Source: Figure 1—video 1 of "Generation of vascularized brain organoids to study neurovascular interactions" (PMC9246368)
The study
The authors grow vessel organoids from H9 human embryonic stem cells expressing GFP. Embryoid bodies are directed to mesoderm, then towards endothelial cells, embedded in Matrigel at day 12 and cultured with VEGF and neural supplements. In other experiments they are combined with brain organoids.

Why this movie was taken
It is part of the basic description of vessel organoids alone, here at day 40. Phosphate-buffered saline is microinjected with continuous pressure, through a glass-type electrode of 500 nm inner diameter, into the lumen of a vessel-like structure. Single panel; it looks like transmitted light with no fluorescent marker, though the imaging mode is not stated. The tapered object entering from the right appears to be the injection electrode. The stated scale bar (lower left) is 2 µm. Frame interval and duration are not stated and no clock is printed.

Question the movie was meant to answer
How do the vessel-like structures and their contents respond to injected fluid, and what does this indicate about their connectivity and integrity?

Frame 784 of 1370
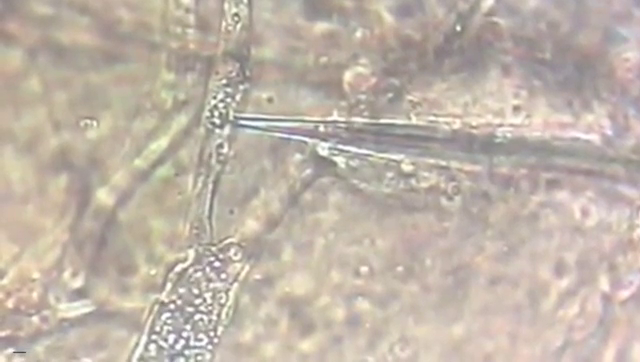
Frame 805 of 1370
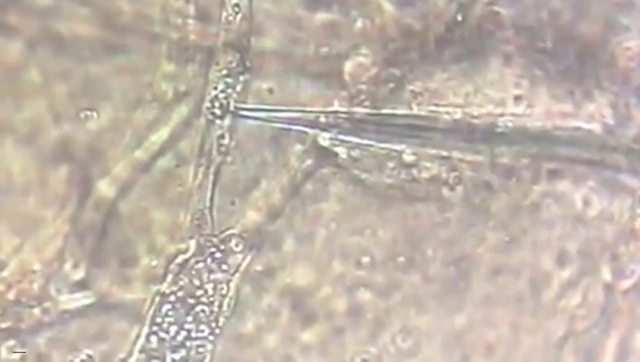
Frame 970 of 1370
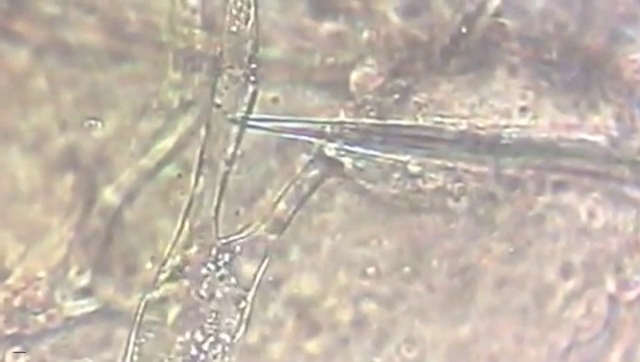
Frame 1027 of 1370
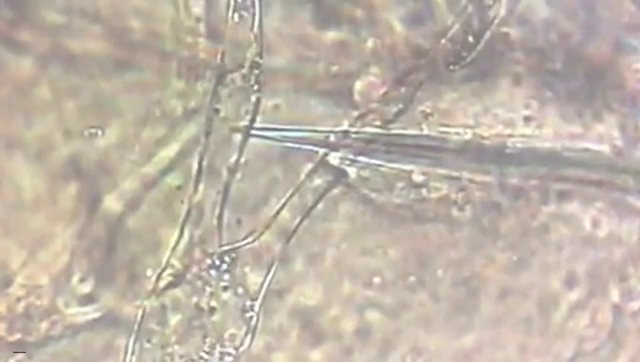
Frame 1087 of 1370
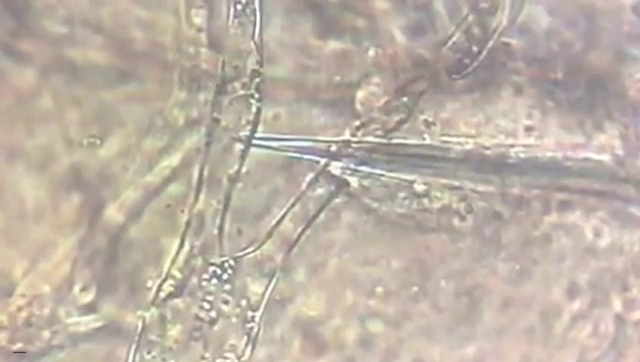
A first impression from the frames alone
Injection behaves as all-or-none: long silence, then abrupt inflation with no tip advance. Seen: through hundreds of frames with the tip at the wall, the granule cluster stays put and the calibre is stable. The cluster then vanishes within a few frames (about 949-952), and the narrow stretch, junction and side branch open soon after, although the tip does not advance. Inference: a threshold was crossed. Candidates are a granule plug clearing from the 500 nm opening, delayed yielding of a wall film over the tip, or reopening of a collapsed lumen. An operator raising the pressure is also possible because no pressure record is given.

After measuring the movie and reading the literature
Vessel burst open, but swelled slightly before
In one injected vessel organoid the narrow stretch and side branch opened suddenly, but the wide tube beyond them had already swelled and relaxed once and then crept wider for at least 60 frames, so the injection as a whole was not silent before the burst.

A glass pipette rests against a thin, granule-filled vessel in one vessel organoid. Below the tip the vessel narrows, meets a side branch and opens into a wide, granule-packed tube. The first reader saw a long silence, then abrupt inflation, and inferred a threshold. The cause cannot be tested here: there is no pressure record, no dye and no second injection (1 of 1).

The burst is real. The granule cluster at the tip loses its pattern at 949-952 while control tissue stays near 0.98. The narrow stretch follows at 952, the side branch by about 961 and a remote branch from about 979. The shaft did not advance.

The silence holds only in part. Before the burst, 0 of 3 narrow positions and 0 of 1 side-branch position widened in an early pulse, and only 1 of 3 narrow positions, by 0.67 px, in the later creep. There the reader is right. The wide tube was not silent. Between 286 and 313 its granules moved about 4 px away from the pipette with tip and control tissue still. Its walls then separated by 1.3-2.9 px at 3 of 3 positions and relaxed over about 170 frames. From 862-886 all three widened again, reaching 2.9-4.4 px before the burst, with slope rising from 0.012 to 0.123 and then 0.80 px per frame.

Was this due to the pipette? In the pulse, beads and cluster beside the tip changed in the same window as the wide tube, while side branch and control tissue did not. This supports coupling through the tip. Against it, the narrow stretch between them did not widen, and in the creep the wide tube changed before the tip cluster. Also against me, most pulse widening was on one wall, and two of four featureless background pairs gave similar numbers with larger noise. Granule motion, independent of the walls, is the stronger evidence for the pulse.

I conclude that this injection was graded in the wide tube and threshold-like in the narrow stretch. Leakage past a blocked or pinched segment, followed by local release, fits best; a changing drive from the operator or an unclogging opening remains likely and cannot be separated.

The paper reports flow and wall expansion only; Figure 1, its supplement and the reporting form do not show the injection. The nearest opened work, on perfused vessel organoids, describes narrow vessels failing to open. What is left as new is a time course in one vessel, mechanically ordinary.

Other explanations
1. Whole system all-or-none. For: kink at 949-952; narrow stretch and side branch nearly quiet before it. Against: 3 of 3 wide-tube positions widened and relaxed, then crept. 8%.
2. The narrow stretch acts as a partly closed valve with an opening threshold, leaking before. For: 0-1 of 3 narrow positions widen before 949, then it opens at 952. Against: cluster loss occurs in the same 3-frame step, so the two cannot be separated. 40%, can coexist with 3 and 4.
3. Constant pressure with the 500 nm opening clogging and clearing. For: the legend says continuous pressure; acceleration and runaway. Against: the pulse and relaxation need clearing and reclogging. 35%.
4. Operator pulse, then ramp. For: explains pulse, recovery, creep. Against: nothing recorded; legend says continuous pressure. 50%.
5. Wall film over the tip yields. For: cluster and wall change beside the tip at 949-952. Against: earlier response. 15%.
6. Fluid from outside the field, or drift unrelated to the pipette. For: narrow stretch does not widen, creep begins in the wide tube first. Against: granules move down-axis, away from the pipette, and beads and cluster at the tip change in the pulse. 15%.
7. Tracking artefact (granules beside the left wall, focus, registration). For: most pulse widening is on the left wall; two featureless background pairs read +3 px. Against: 3 of 3 positions agree, granule motion is independent, sharpness steady, 0 of 3 control-tube pairs pass the creep test. 10%.

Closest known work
Nearest opened: PMC10873332 (passages), human blood vessel organoids perfused on a chip; it cites earlier reports that narrow capillaries fail to open at the channel interface, and without a linking endothelial bed its organoid vessels were not perfused. Same: organoid vessels whose filling is limited by narrow access. Different: chip and beads; no pipette inflation time course in the passages read.
PMC9246368 (source, opened): same movie, flow and wall expansion only.
PMC9944300 (passages): modelled threshold pressure for giant vacuoles in single endothelial cells. Same: pressure threshold. Different: cell scale.
PMC8779378 (not opened, abstract): capillary injection into intestinal organoid lumens with pressure control and cyclic strain.
Left as new: only the two-phase time course in this single vessel. Nine searches found no description of it, in titles and abstracts of open papers only.

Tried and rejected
Raw frame differences: dominated by camera drift, replaced by landmark registration. Registration is poor after about 1260 and not used there. Tip template noisy along its axis. Wide-wall traces jump after about 1010 and the left-wall trace slips at 955 and 976-982, so the exponential fit after the burst (about 11 frames) is rough. Background wall pairs tried as controls are unusable because they have no edge (sd 0.5-11.5, two reading +3.0 px); one uninjected-tube pair is noisy too. Small median steps of granules between neighbouring frames are near the control level before 880 and did not detect the creep clearly; wall separation did. Physical units not used: no frame rate, scale bar unverified. A shaft tint change near 934 was seen but not measured.

